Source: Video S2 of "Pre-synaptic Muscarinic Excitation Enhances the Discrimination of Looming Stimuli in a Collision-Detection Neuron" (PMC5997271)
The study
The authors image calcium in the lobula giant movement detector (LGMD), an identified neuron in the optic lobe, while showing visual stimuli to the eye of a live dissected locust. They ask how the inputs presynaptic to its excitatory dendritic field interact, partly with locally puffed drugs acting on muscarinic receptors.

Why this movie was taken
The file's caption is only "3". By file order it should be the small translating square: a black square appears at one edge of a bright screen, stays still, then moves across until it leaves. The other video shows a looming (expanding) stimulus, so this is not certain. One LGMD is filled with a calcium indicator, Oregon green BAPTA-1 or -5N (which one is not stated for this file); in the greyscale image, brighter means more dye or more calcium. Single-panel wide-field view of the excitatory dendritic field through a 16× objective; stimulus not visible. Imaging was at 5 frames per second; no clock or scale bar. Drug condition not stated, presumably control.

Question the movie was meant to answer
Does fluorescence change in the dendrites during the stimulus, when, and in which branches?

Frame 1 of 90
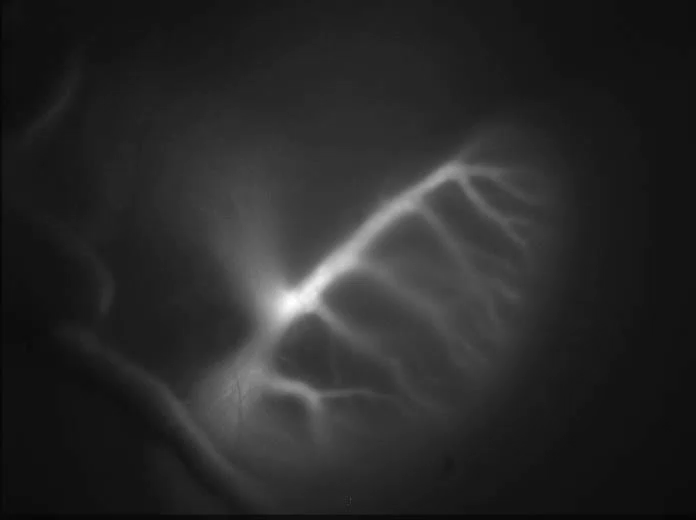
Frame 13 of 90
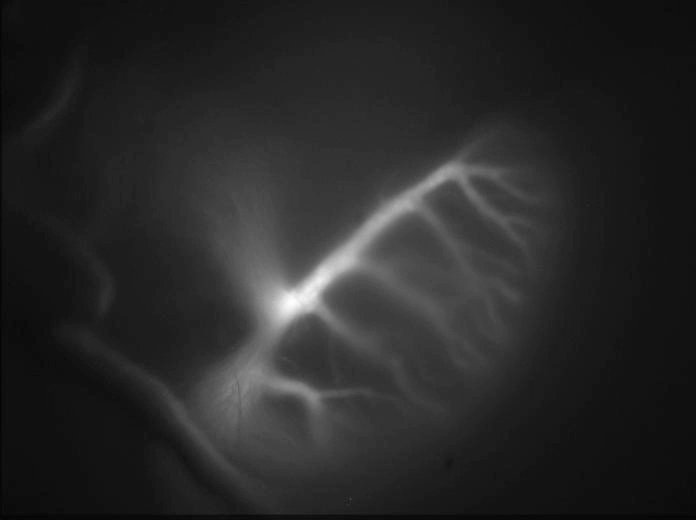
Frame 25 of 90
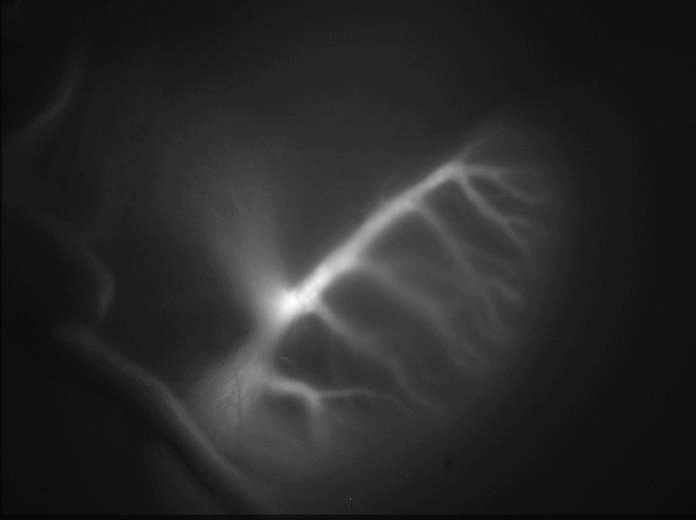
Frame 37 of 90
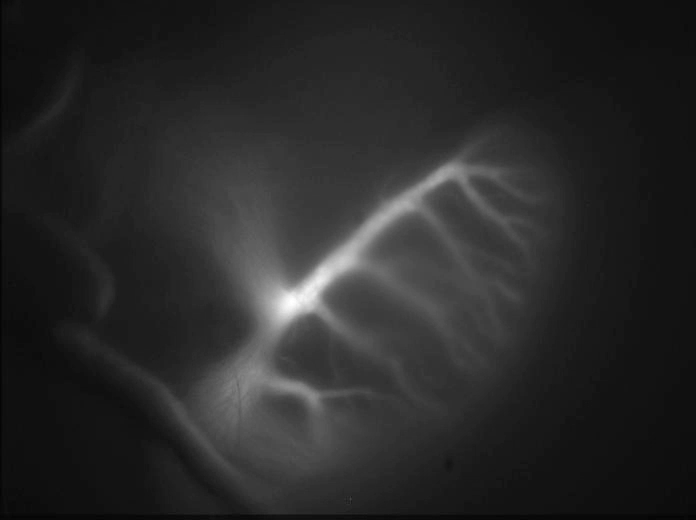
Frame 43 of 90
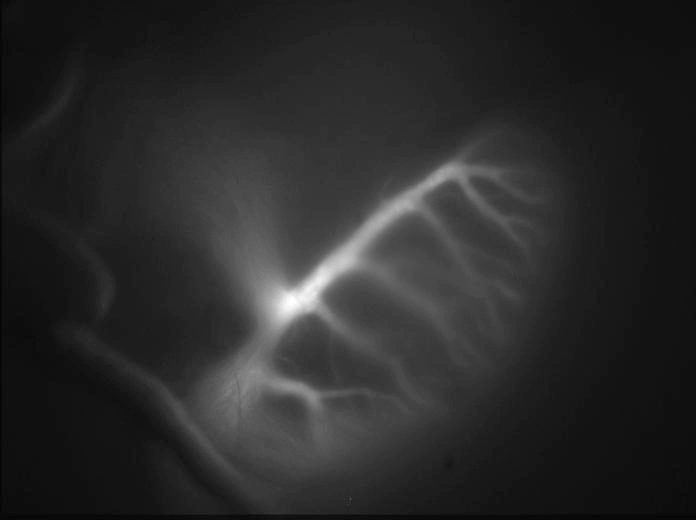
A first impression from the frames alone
The first response holds a plateau where ordinary clearance should already have lowered it. Frames: the rim steps up 8-10% by about frame 19 and holds that level until about frame 33, roughly 2.8 s. After the sweep, calcium in the same fan decays with a half-time of roughly 4-6 s, so a step followed by silence should have lost a visible part of its gain. Inference: calcium probably keeps entering while the square presumably stands still, through sustained afferent firing, persistent receptor activation or recurrent excitation among neighbouring afferents. That would be notable in a pathway known for its response to change and motion. The first branch may also clear calcium more slowly than its neighbours, or the square may have moved slightly.

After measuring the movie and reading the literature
Branch calcium stays up under a stationary square
When a small dark square appeared and then stood still for four seconds, calcium in the one branch of a locust motion-sensing neuron that views it rose and did not fall back, so its input probably stayed active without motion; the paper plots this response but the passages read do not discuss it.

What could not be tested comes first: nobody removed the square at different delays, flashed it briefly with this dye, or recorded the afferents. All that follows is 1 event in 1 neuron.

The LGMD is a locust neuron known for responding to looming and moving objects. Here a small dark square appears at the edge of a bright screen, waits, then moves. The first reader noticed that the dendritic region viewing it brightens and does not fade during the wait.

That is in the pixels. Fluorescence at the rim of the first side branch leaves baseline at frame 13, reaches 8.2% by frames 19-21 and creeps to 9.9% at frames 31-32. Of 37 active sub-tiles, 26 rise, 11 are flat and none falls; 0 of 112 tiles elsewhere show such a step or slope. Drift, saturation and encoder refresh do not explain it. By protocol the square was still from 2 to 6 s, frames 11 to 31.

Does input continue? Clearance here is slow (8.9 s against 4.2-4.9 s further out), so the reader's comparison overstated the conflict. Against the reading, the same rim is nearly flat again after its peak, when the square should have passed, and yields the same apparent input as during the wait (1.58 against 1.73 %/s). Spill-over from active neighbours fits that second stretch (rms 0.26 against 0.70), and neighbours are quiet during the wait, but that is a fit, not a test. Clearance alone cannot make the signal climb, and models without input during the wait misfit at every time constant tried. Continued release remains the best reading, about 70%; tonic afferents are inferred from postsynaptic calcium, and release from internal stores is untested.

The suggested muscarinic mechanism is not supported. In 1 other animal a small hold survives scopolamine while the motion response halves, and muscarine leaves the hold about unchanged in 1 neuron. Incomplete block and eye tremor remain possible.

The paper already contains the observation. Fig S4Ca plots this stimulus in a dendrite of matching shape, with the first branch stepping up and holding; Fig 4Ea shows a smaller, sagging version in another animal; Fig S6 shows no time course. The passages read do not remark on it. A later paper mentions sustained visually elicited excitation of this neuron, and flies have sustained OFF afferents such as Tm9. What is left as new is the slope and its reading. The decisive test is removing the square at different delays with OGB-5N, with and without muscarinic block.

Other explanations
(a) Slow clearance or delayed calcium handling, about 18%. For: tau is 8.9 s here; the rim is nearly flat for about 2.8 s after its own peak too; Fig S2A shows OGB-1 decaying slowly, to roughly 40% of peak 5 s after a loom, where OGB-5N is faster. Against: it cannot raise the signal. A slow release from internal stores could, and is not tested. With muscarine and gratings the same branches do fall, from about 30-35 to about 20%, within the 4 s hold.
(b) Muscarinic persistence or recurrent excitation as the cause of the sustained input, about 10% (a sub-case of the best explanation). Under scopolamine, in 1 other animal, a small hold of about 3-4% remains against 4-5% in control, while the motion response halves. Muscarine leaves the hold near 5-6% in 1 neuron. Incomplete block cannot be excluded.
(c) Movement of the square: excluded by the intended protocol, no per-trial log. Tremor of the eye acting as tiny motion: about 7%, untested; the tissue in view does not drift but the eye is out of view.
(d) Spread of dye or calcium into the ROI: spot size constant, centre shift 5 px; about 3%.
(e) Bleaching, lamp, stage drift or encoder artefact: against, by tile null, background and registration; about 2%.

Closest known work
Nearest: PMC5997271 (source, opened): same stimulus and the hold itself plotted in Fig S4Ca and 4Ea. Left as new: only the measured upward slope, its spatial count and the reading as tonic input. 
PMC9674337 (opened at passages): follow-up on the same neuron, OGB-1, translating squares; sequential field A activation, and a remark that hemifield input triggers a sustained rate of visually elicited and spontaneous excitation; no stationary-object plateau in the passages read. 
PMC8371135 (opened at passages): in Drosophila, Tm9 responds to full-field OFF flashes with sustained and Tm4 with transient kinetics; same kind of signal, other insect, recorded presynaptically. 
PMC5075876 (opened at passages): contacts between the afferents, proposed as inhibitory; no stationary-object response in those passages. 
PMC5947989 (opened at passages): dendritic channels; nothing on stationary objects in those passages. 
Zhu and Gabbiani 2016 and Peron et al. 2009 are cited by the source; title searches did not return them.

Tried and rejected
Stage drift, saturation, repeated frames, encoder refresh, lamp drift. Spread of the spot. Passive clearance from onset input at seven time constants, 4-1000 s. Apparent-input conversion as proof of tonic input: rejected, because it gives the same value in frames 42-52. The looming movie as a control: never still. The 50 ms flash as a refutation of slow dye: its dye is unstated. Side observation: mid and distal branches lose 2-4% during the wait, as in Fig S4Ca, but the decline partly precedes the square, so bleaching and suppression cannot be separated.

